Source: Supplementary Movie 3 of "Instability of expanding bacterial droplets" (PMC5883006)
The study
The authors put a magnetized nickel particle (30–40 µm radius) in a hanging drop of a very dense suspension of swimming Bacillus subtilis (about 2 × 10^10 cells per cm³). The particle sinks to the bottom of the drop and is held there by capillary forces. A rotating horizontal magnetic field spins it and stirs the fluid. They study how swimming bacteria are distributed around the particle and what they do when the spinning is stopped.

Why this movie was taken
It is one of three movies of the same kind of experiment at different rotation frequencies (40, 160 and 400 Hz); this is the 40 Hz one, the lowest. The imaging is most likely bright field with unlabelled strain 1085; no fluorescent marker is used. In this view, darker grey means more bacteria and brighter grey means fewer; the solid black object is the nickel particle. Single panel. Rotation is stopped in this experiment; the exact frame is not stated. Frame interval and scale bar are not given; the particle size is a rough guide.

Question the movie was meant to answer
At this rotation frequency, how are bacteria distributed around the particle, and how does that distribution change, in extent and shape, after rotation stops?

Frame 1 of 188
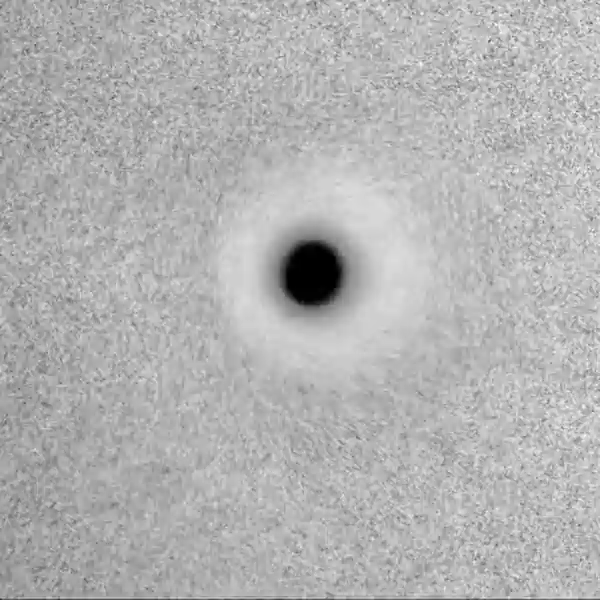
Bacillus subtilis cells are rods a few micrometres long that swim by rotating bundles of flagella. In suspensions this dense, they push fluid on one another and align, and in other experiments this produces swirling collective flows that keep the population mixed. Here the nickel particle adds a vortex. In more dilute B. subtilis, such a vortex aligned the rods along curved streamlines, and their own swimming then carried them outward, whereas killed cells stayed evenly spread (PMC4814579). Stopping the rotation will remove that bias and test how a population driven only by its own motility erases the density differences.

The bacteria are already unevenly distributed, so the particle is most likely still spinning, although one frame cannot show rotation. A narrow dark collar hugs the particle and is probably a dense layer of trapped cells beside and beneath it; in the 160 Hz companion movie the resting particle has no collar, so a plain shadow is unlikely. Outside lies a broad, roughly circular depleted zone whose diffuse edge lies a little over three particle radii from the centre on one side and about four on the other. The grainy background beyond it is the dense suspension, with no obvious large-scale clustering. The near-circular shape fits a steady balance between vortex-driven redistribution and swimming that would refill the gap.

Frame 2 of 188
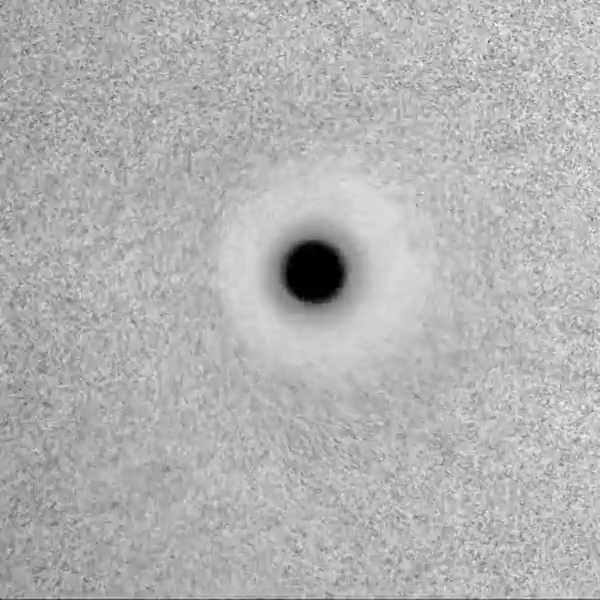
The spinning particle is sweeping the bacteria around it in a vortex while their distribution holds steady. Between these two frames the grain just outside the depleted zone circulates clockwise as viewed, by about a quarter of a particle radius, and this motion weakens steadily outward until it almost vanishes beyond seven or eight radii. This settles that rotation is on. The particle's outline also goes from slightly elongated to nearly round and its centre shifts by a small fraction of its radius, as expected if an irregular particle is turning and wobbling, though two frames cannot give its rate.

The depleted zone keeps its radius, its diffuse margin and its near-circular shape, and the dark collar stays in place, moving with the particle at most. Swimmers from the dense suspension are therefore not visibly gaining ground. Probably the shear keeps reorienting rods near the particle fast enough to offset the inward spread from random swimming and collective stirring outside.

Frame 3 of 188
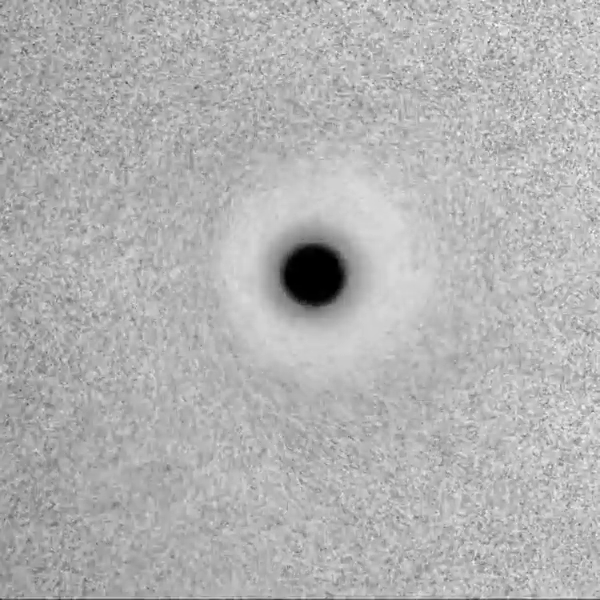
The bacterial distribution is still unchanged, with no sign that swimmers have begun to refill the depleted zone. The particle shifts again by less than a tenth of its radius, consistent with continued driven wobble. The zone's diffuse outer margin stays where it was, so cell density apparently does not follow each small displacement. It probably reflects the vortex averaged over many turns, because cells need far longer to swim across the zone than the particle needs to rotate.

The dark collar remains centred on the particle as it moves, which fits cells held close to its surface by the flow. Beyond the margin, the grain of the dense suspension keeps circulating around the particle, fastest at the margin, without forming larger clusters or inward streams. Cells there are carried along circular paths, so re-entry would have to come from their own swimming across those paths, and it produces no net gain of cells near the particle.

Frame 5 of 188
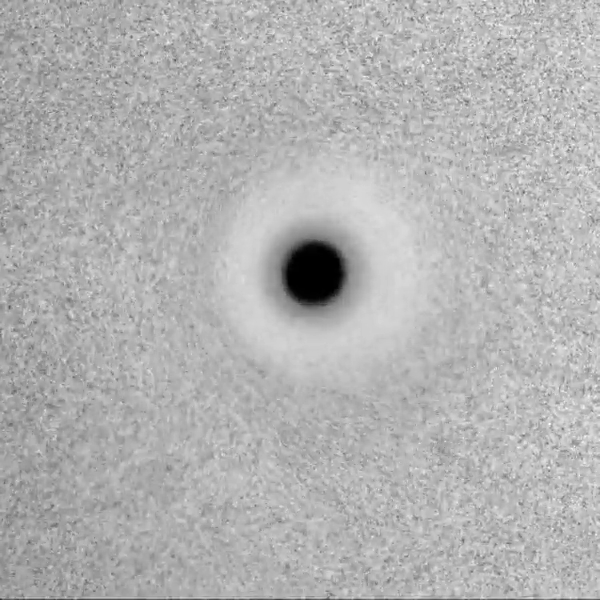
The bacteria stay in what looks like a steady state, with depletion around the driven particle neither deepening nor being refilled. The particle's outline becomes slightly elongated along a slant and then along a different direction, while its centre moves by only a small fraction of its radius, so it is still turning, and the suspension just outside the zone still circulates around it at an unchanged rate.

The depleted zone keeps its reach and diffuse edge. Taking the particle's known radius as a guide, it extends roughly 100 µm or somewhat more from the centre, tens of cell lengths, so the particle's influence reaches well beyond cells touching its surface. Its brightness supports a real shortage of cells. Its smooth texture is weaker evidence, because fast flow near the particle could also blur individual swimmers. Outside, the fine grain is carried round without inward streams or growing clusters, so exchange across the margin remains roughly balanced.

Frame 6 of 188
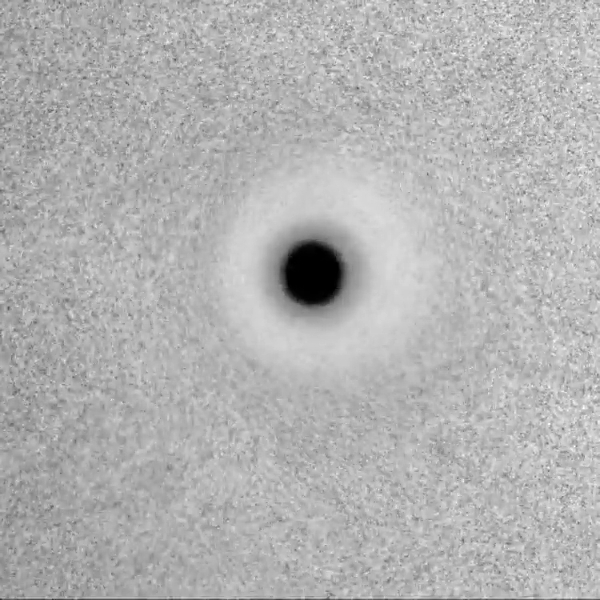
The bacterial distribution shows no net change, so the depletion is still being maintained and swimmers have not begun to refill it. The particle moves by only a few percent of its diameter and its outline changes slightly, consistent with continued driven wobble.

The depleted zone keeps its reach and diffuse margin, and the small differences in brightness along that margin are no larger than earlier frame-to-frame variation. In the surrounding suspension the fine grain rearranges mainly because the vortex carries it round, fastest near the margin and much slower a few radii farther out, so neighbouring layers of cells slide past one another. This is the shear expected to turn and align the rods. The dark collar remains, a little broader on one side of the particle, as a layer of trapped cells around an off-centre, wobbling particle could be. Stopping the rotation should test this, because gathered cells could then disperse.

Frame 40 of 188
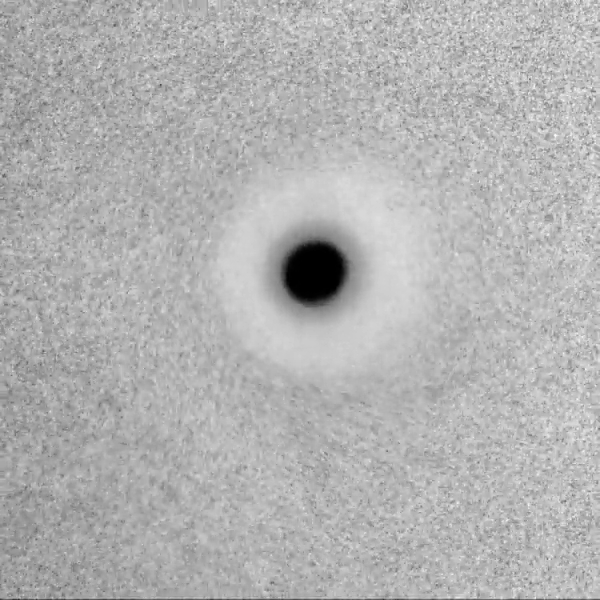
The bacteria remain in a driven steady state: over many turns of the particle, the depleted zone neither fills in nor expands clearly. The particle's outline still alternates between nearly round and slightly elongated along changing directions, so rotation has evidently not been stopped. The zone still reaches a little over three particle radii on average, and its margin looks slightly better defined along parts of its circumference, a modest change that could reflect local rearrangement of cells at the edge.

This longer persistence strengthens the idea of a dynamic balance. Motile cells at the margin would be expected to blur the boundary if nothing opposed them, so the vortex is probably still biasing their swimming enough to offset re-entry. Just outside, some of the grain forms short streaks running roughly along the margin. They lie along the measured circular motion of the suspension, which has kept the same speed since the start, so they probably show cells carried and aligned by the flow, though individual rods are not resolved. The dark collar also persists with the same width and darkness, so the trapped layer is neither gaining nor losing cells detectably.

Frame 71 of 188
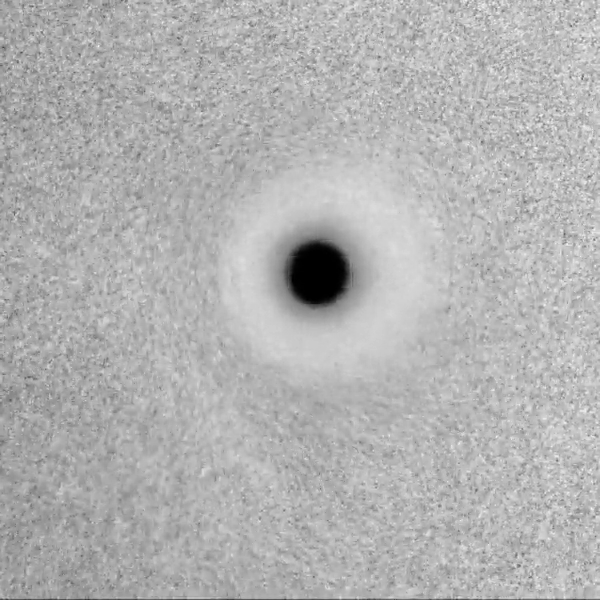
The bacteria keep the same balance: the depleted zone still reaches a little over three particle radii and its interior is no darker, so swimmers have made no net gain on it. The particle's outline keeps changing orientation while the particle shifts only slightly, so the drive is evidently still on. The edge definition noted earlier has not progressed, suggesting fluctuation at the margin rather than sharpening.

Outside, the suspension is less uniform than the zone. A faint lighter band, already hinted at before, persists to one side beyond the margin, and the grain nearby forms short streaks that partly follow the zone's curve. The streaks fit cells being carried or aligned by the circulating flow. The band probably reflects slow, uneven bacterial density or layer thickness, perhaps shaped by collective swimming, but it does not open into the depleted zone or distort its near-circular shape. The vortex therefore still appears to dominate close to the particle.

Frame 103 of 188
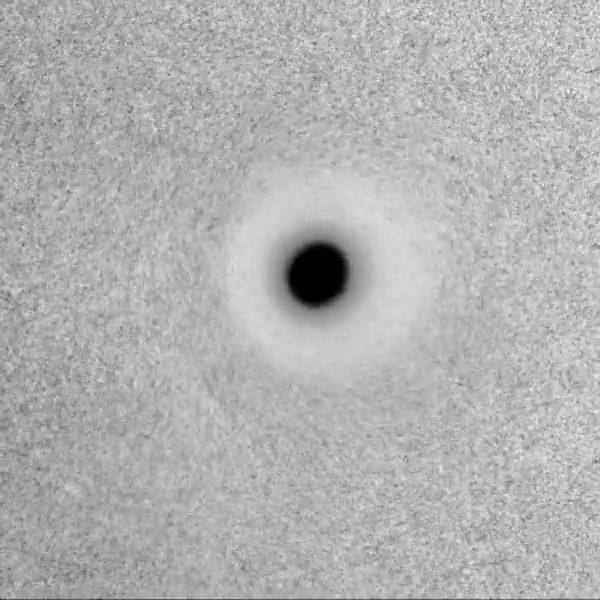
The bacteria have made no net change: swimmers are still being kept out of the depleted zone, which holds its average reach of a little over three particle radii, its near-circular shape and its diffuse margin. The particle's outline still switches between nearly round and slightly slanted, and the suspension outside still circulates as fast as at the start, so the movie is more than half over without a visible response to stopping.

The faint lighter band outside the margin has stayed on the same side of the particle through many turns. Circulation there is only about a fifth to a tenth of that at the margin, but over a hundred frames it should still have carried a loose patch a few particle radii around. The band is therefore probably renewed in place or reflects uneven layer thickness more than cell density. This weakens the earlier suggestion that collective swimming shapes it, since such swirls usually rearrange quickly in other dense suspensions. The unchanged dark collar fits a stable layer of trapped cells, with capture and escape in balance.

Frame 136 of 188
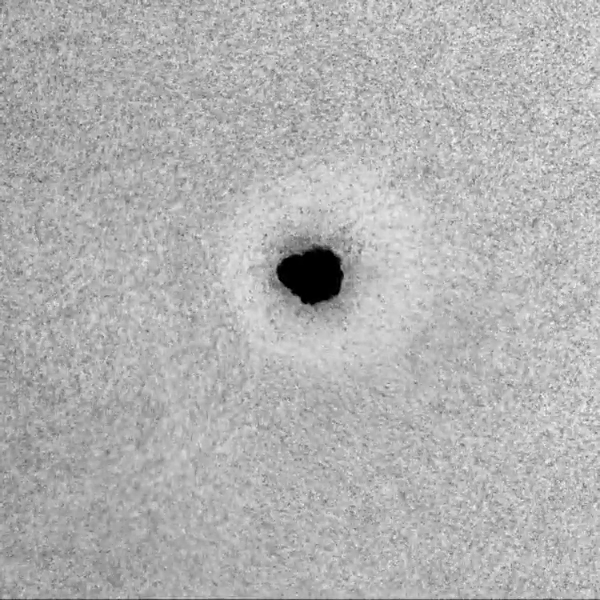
The particle was stopped at about frames 120–122, and the bacteria are now redistributing without the vortex. The circular motion outside the zone falls about sixfold within a frame, then lingers weakly in the same direction and fades, probably because cells left aligned by the vortex keep swimming that way, though slow settling of fluid in the drop could contribute. The particle's lobed outline holds one orientation, so its round shape was rotational blur. The dark collar resolves into grains and loses about a third of its darkness, as trapped cells swim out; in more dilute suspensions, trapped cells also left once rotation ended (PMC4814579). Specks appear in the inner depleted zone, although some were probably hidden by fast flow before. The collar spreads smoothly, without the dark fingers seen after the stop in the 160 Hz companion movie.

The depleted zone survives at nearly its former reach, confirming a real shortage of cells, but its margin is slightly more ragged and on one side is already being refilled from outside. The particle has begun to drift, by about a third of its radius. The faint outer band also remains, so it does not need continuous renewal by the vortex.

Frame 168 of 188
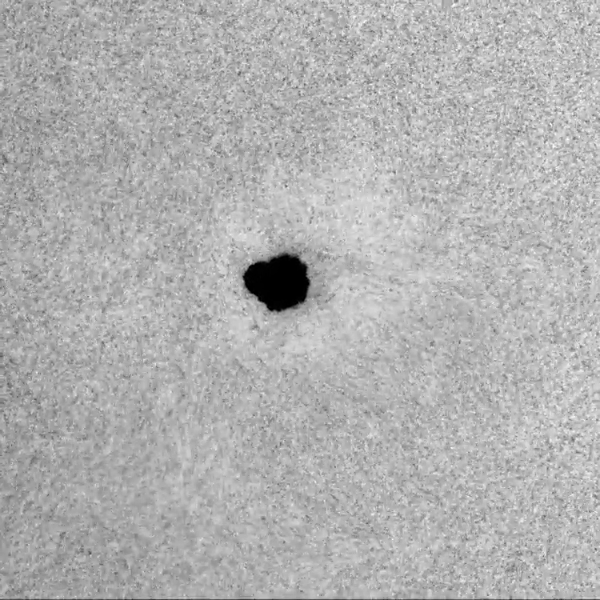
The bacteria are erasing the density pattern now that no vortex maintains it. The depleted zone has lost its circular shape and more than half of its contrast. It survives as uneven patches, mainly on two sides of the particle, with a grainier, streaked tract between them. Cells in this tract move after the drifting particle, nearly as fast as it close behind and not at all a few radii farther back, while cells on either side drift slowly in toward the tract. The tract is thus at least partly the particle's wake, so the patchiness need not mean that collective swimming carries groups of cells in. No coherent inward stream shows elsewhere, which fits cells swimming in individually or in small groups.

The dark collar has largely dispersed without forming fingers, strengthening the case that it was accumulated cells. The particle has drifted a little over one radius since frame 136 without turning, and the remaining collar lies on its trailing side, so some cells were probably left behind or are dragged along. The weak circulation left over from the vortex has faded further, as expected if swimming cells are losing their common alignment.

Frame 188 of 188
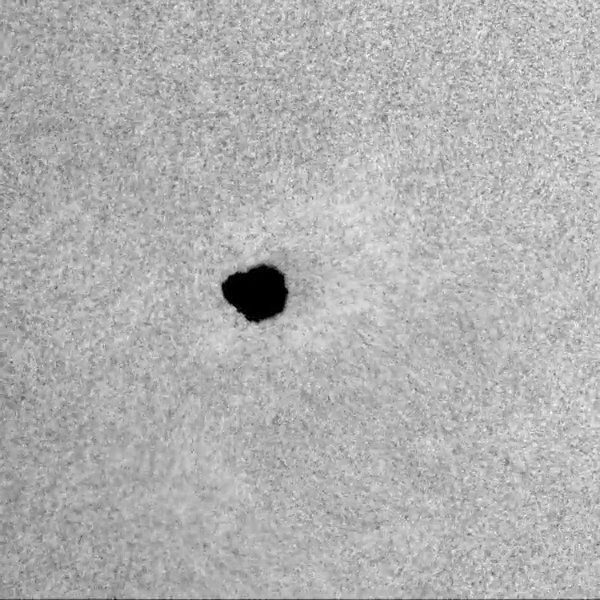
The bacteria continue to even out their density, but the movie ends before the suspension is uniform. The depleted zone is fainter and no longer encircles the particle. Its palest patches lie mostly on and beside the particle's trailing side, with a smaller one on one flank, while the leading side has nearly matched the surroundings. The streaked tract between the patches has lost its distinctness as cells spread, and what remains still follows the particle as a weak wake.

The particle has drifted a further four-fifths of a radius in nearly the same direction, still without turning, and the pale remnant has not moved with it. The shortage of cells is thus a fading trace of the former vortex, not something the resting particle creates. The collar is now a weak smudge on the trailing side, as expected if its cells are dispersing. The suspension a few radii away does not move with the particle, so neither a broad flow nor a coherent bacterial current carries it. More likely it is sliding back to its resting place at the bottom of the drop: in both companion movies the particle is displaced while spinning and heads back once stopped. The faint outer band persists, so it is probably unrelated to refilling.

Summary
*Bacillus subtilis* swims and stirs its own dense suspension, which tends to even out cell density. The spinning particle opposes this: its vortex carries the cells round and probably aligns the rods so that their swimming takes them outward, keeping a depleted zone open, while some cells stay trapped in a dense layer (the "droplet" of the paper's movie titles) at the particle. From frame 1 to about frame 120, the cells held a steady pattern, with a dark collar out to about 1.7 particle radii, a pale zone to about 3.4 on average, and circulation of about a quarter radius per frame just outside it. Rotation stopped at frames 120–122: the circulation fell about sixfold within a frame and the collar resolved into grains. By frame 136 the collar had lost about a third of its darkness and was spreading outward, and the zone kept most of its reach. By frame 168 the zone was patchy and the collar largely dispersed, and by frame 188 only a faint, lopsided remnant was left. The particle drifted about 2.3 radii meanwhile without turning, distorting the recovery. Swimming therefore nearly erased the pattern in about 67 frames, with some stirring by the particle's wake; real time is unknown.

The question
At 40 Hz, cells form a small dense collar around the particle, surrounded by a near-circular, slightly off-centre depleted zone reaching about 3.2 to 4 particle radii, roughly 100–135 µm from the centre on average. After the stop the collar expands stably: its cells thin out and spread into the depleted zone without the dark fingers and plumes that break out in the 160 and 400 Hz companion movies, whose collars are wider and darker. The depleted zone itself does not expand. It keeps nearly its former reach at frame 136, breaks into patches by frame 168, and fades to an off-centre remnant by frame 188. Refilling is incomplete. Without a frame interval, the recovery rate cannot be given, and brightness is not calibrated to cell density. The particle's drift, from about frame 122 on, confuses changes in shape, and the onset of depletion is not shown here.

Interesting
First, cells gather at the particle while being depleted farther out. The collar is very probably cells, because in the companion movies a resting particle has none and it builds up after spinning starts. At lower density, cells trapped by the vortex swam away after the stop, and killed cells stayed evenly spread (PMC4814579). Whether shear trapping or inflow beneath the particle gathers cells here is not shown. Killed cells and passive beads at this density, imaged at several depths, would separate these.

Second, the expansion is smooth here but fingered at higher frequency. A denser collar may push outward more strongly as its cells swim, so instability may need a threshold density. The difference is clear, its cause a guess. Varying the spinning time at one frequency would change the collar's density alone and test this.

Third, a weak circulation in the old direction outlasts the stop, at about a sixth of its former speed, and fades over the rest of the movie. It is well above what the same measurement finds elsewhere in the field. Aligned cells may keep swimming in that sense, or the drop's fluid may settle slowly. Repeating the stop with non-motile cells would show which.

Fourth, the particle drifts from the moment it stops and drags a short wake, into which cells slowly converge. The suspension farther out does not move with it, and in both companion movies it heads back to where it rested before spinning, so it is probably sliding back to the bottom of the drop.

